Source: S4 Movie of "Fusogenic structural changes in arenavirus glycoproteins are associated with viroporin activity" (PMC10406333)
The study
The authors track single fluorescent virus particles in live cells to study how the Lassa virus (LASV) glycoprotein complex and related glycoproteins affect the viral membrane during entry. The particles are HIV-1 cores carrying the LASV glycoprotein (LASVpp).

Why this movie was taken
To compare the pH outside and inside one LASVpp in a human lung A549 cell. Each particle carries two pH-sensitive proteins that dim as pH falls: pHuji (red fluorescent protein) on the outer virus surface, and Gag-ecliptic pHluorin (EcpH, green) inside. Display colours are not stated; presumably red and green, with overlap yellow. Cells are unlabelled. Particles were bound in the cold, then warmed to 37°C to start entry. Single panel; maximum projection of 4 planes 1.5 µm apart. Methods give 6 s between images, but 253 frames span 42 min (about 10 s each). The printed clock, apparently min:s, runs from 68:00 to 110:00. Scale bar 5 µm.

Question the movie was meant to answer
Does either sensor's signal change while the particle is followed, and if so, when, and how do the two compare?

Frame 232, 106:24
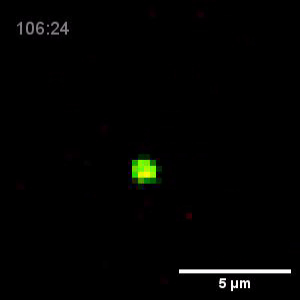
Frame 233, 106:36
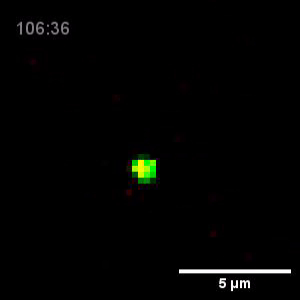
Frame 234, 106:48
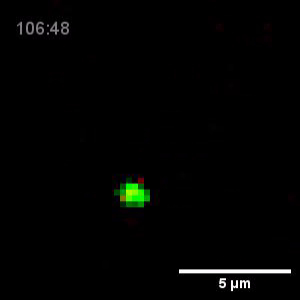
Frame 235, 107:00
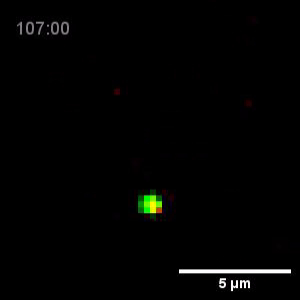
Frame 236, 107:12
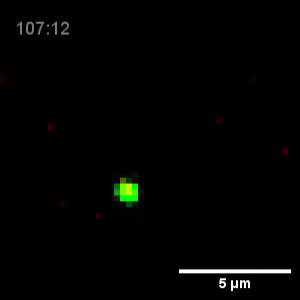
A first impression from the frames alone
Outer pHuji falls before inner EcpH, leaving a pH difference across the viral membrane for only about 40 s. Seen: pHuji weakens from 106:24-106:36 and is almost gone at 107:24, while EcpH is still saturated at 107:12 and only begins its final loss at 107:24. Notes record EcpH shrinking at 107:36, two or three pixels at 107:48, one faint pixel at 108:00, and nothing afterwards. Known: both sensors dim with acid, and the glycoprotein undergoes acid-triggered shape changes. Inference: the envelope first excludes protons, then becomes permeable within tens of seconds. The EcpH loss spans several time points, which looks more like progressive acidification than an instant release of contents, although slow leakage of EcpH would look similar. The brief lag could reflect the time the glycoprotein needs to reach a triggering pH or state.

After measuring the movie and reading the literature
Virus particle's outer acid sensor fades before inner
In one virus particle the acid sensor on the outside faded some tens of seconds before the one inside, as the authors report, but the movie alone cannot prove that the pH inside and outside differed during that time.

A virus in an acidifying endosome meets acid first on its outside. If its envelope is tight, an inner pH sensor stays bright; if the envelope leaks protons, the inner sensor fades too. The first reader saw the outer sensor fade before the inner one in this movie. In 1 of 1 such particle that is right.

Of 253 frames, 211 are unique and 12 s apart. The outer sensor is at 0.45 of baseline at 106:48 while the inner one is at 1.02; at 107:24 they stand at 0.15 and 0.63; by 108:00 both are gone. The fall is uneven: at 107:00 both are equally reduced after clip correction, and the outer sensor keeps bright pixels to 107:12. Identical fading in both channels almost never produces the measured lag, so the order is real.

Its length depends on scoring. Clipping alone adds about 9 s. Corrected half-loss gives about 15 s, the authors' unclipped trace about 20 s by eye, and their marks near complete loss 36 s. At 30% the corrected lag disappears into the display floor.

Whether the pH differed across the envelope is not settled here. The outer sensor has the higher pKa, about 7.7 against 7.1. With equal pH on both sides, simulations give a lag of 15.5 s with a shallow inner-sensor response, as observed, and 2 s with a steep one. One image, 106:48, argues for a real difference, and even that could occur by chance in 9-17% of runs if noise is as high as 25%. The control particle with influenza glycoprotein loses its outer signal in 12 s and keeps most of the inner one for the next minute, but the inner signal then falls to about 40% over several minutes. The Lassa particle's inner signal also falls faster than the interior rates plotted in Fig 5B, with a different sensor, and the particle moves about eight times faster at the end, so loss of focus may contribute. Quenching against escape of the inner protein is untested, as is any role of the glycoprotein.

The finding is in the source paper: legends give both times for this particle, Fig 3B plots both traces, Fig 3F the lag of each particle, and the text a mean of 0.8 min with the same explanation. Interior acidification before Lassa fusion was also reported earlier (PMC9410554). What is left is a caution on measuring the lag. Calibrated, unclipped traces would resolve it.

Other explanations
1) Equal pH, unequal sensors (particle already proton-leaky; the paper finds 3.9% of LASVpp quench at once, a check, and about a quarter of lags are zero). For: the 15.5 s lag with Hill slope 1 and fit of the last images. Against: 106:48, and a slope of 2 gives almost no lag. About 30%. 
2) Display clipping alone. Gives a raw lag of about 9 s; corrected lag of 15 s or more in under 1% of simulations; lag persists in the published trace. About 3% alone, but certainly contributes. 
3) Loss of focus or departure from the 4.5 um stack. For: fast motion, no residual in either channel after 108:12 whereas IAVpp pHuji leaves about 8-17%, and the very fast EcpH fall. Against: should dim both together. About 5% alone, about 20% as contributor to the last images. 
4) Release of EcpH. Not testable: no neutral core marker and no recovery by 110:00. Fig 1B and S1, with other labels, favour quenching. About 5%. 
5) Bleaching. Slow red decline over 38 min, final fall in about a minute. Under 2%.

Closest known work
PMC10406333 (source, opened): same particle, sensors, order and lag. PMC9410554 (opened): LASVpp interior YFP quenching before fusion, attributed to viral membrane permeabilization; no outer sensor in the passages read. PMC3295812 (opened): interior acidification of single influenza virions through M2; different channel and supported membranes. PMC6448856 (abstract only): model of influenza virion acidification. Left as new: nothing biological, only a caution on how much of the lag in this one movie comes from clipping, sensor pKa and scoring near complete loss.

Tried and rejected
Per-image clipped-Gaussian fits were too noisy for a trace and supplied only baseline parameters. Duplicates, bleaching and noise as origin of the order: rejected. Clipping as whole cause: rejected, as part: kept. Equal pH with unequal sensors: not rejected. The 30% threshold lag: uninformative because of the display floor. Hill slopes (pHuji 1.1, EcpH 1-2) and starting pH (7.0-7.4) are my assumptions. Fig 3B values were read by eye. My earlier statement that green persists for minutes in the control was too strong and is narrowed.

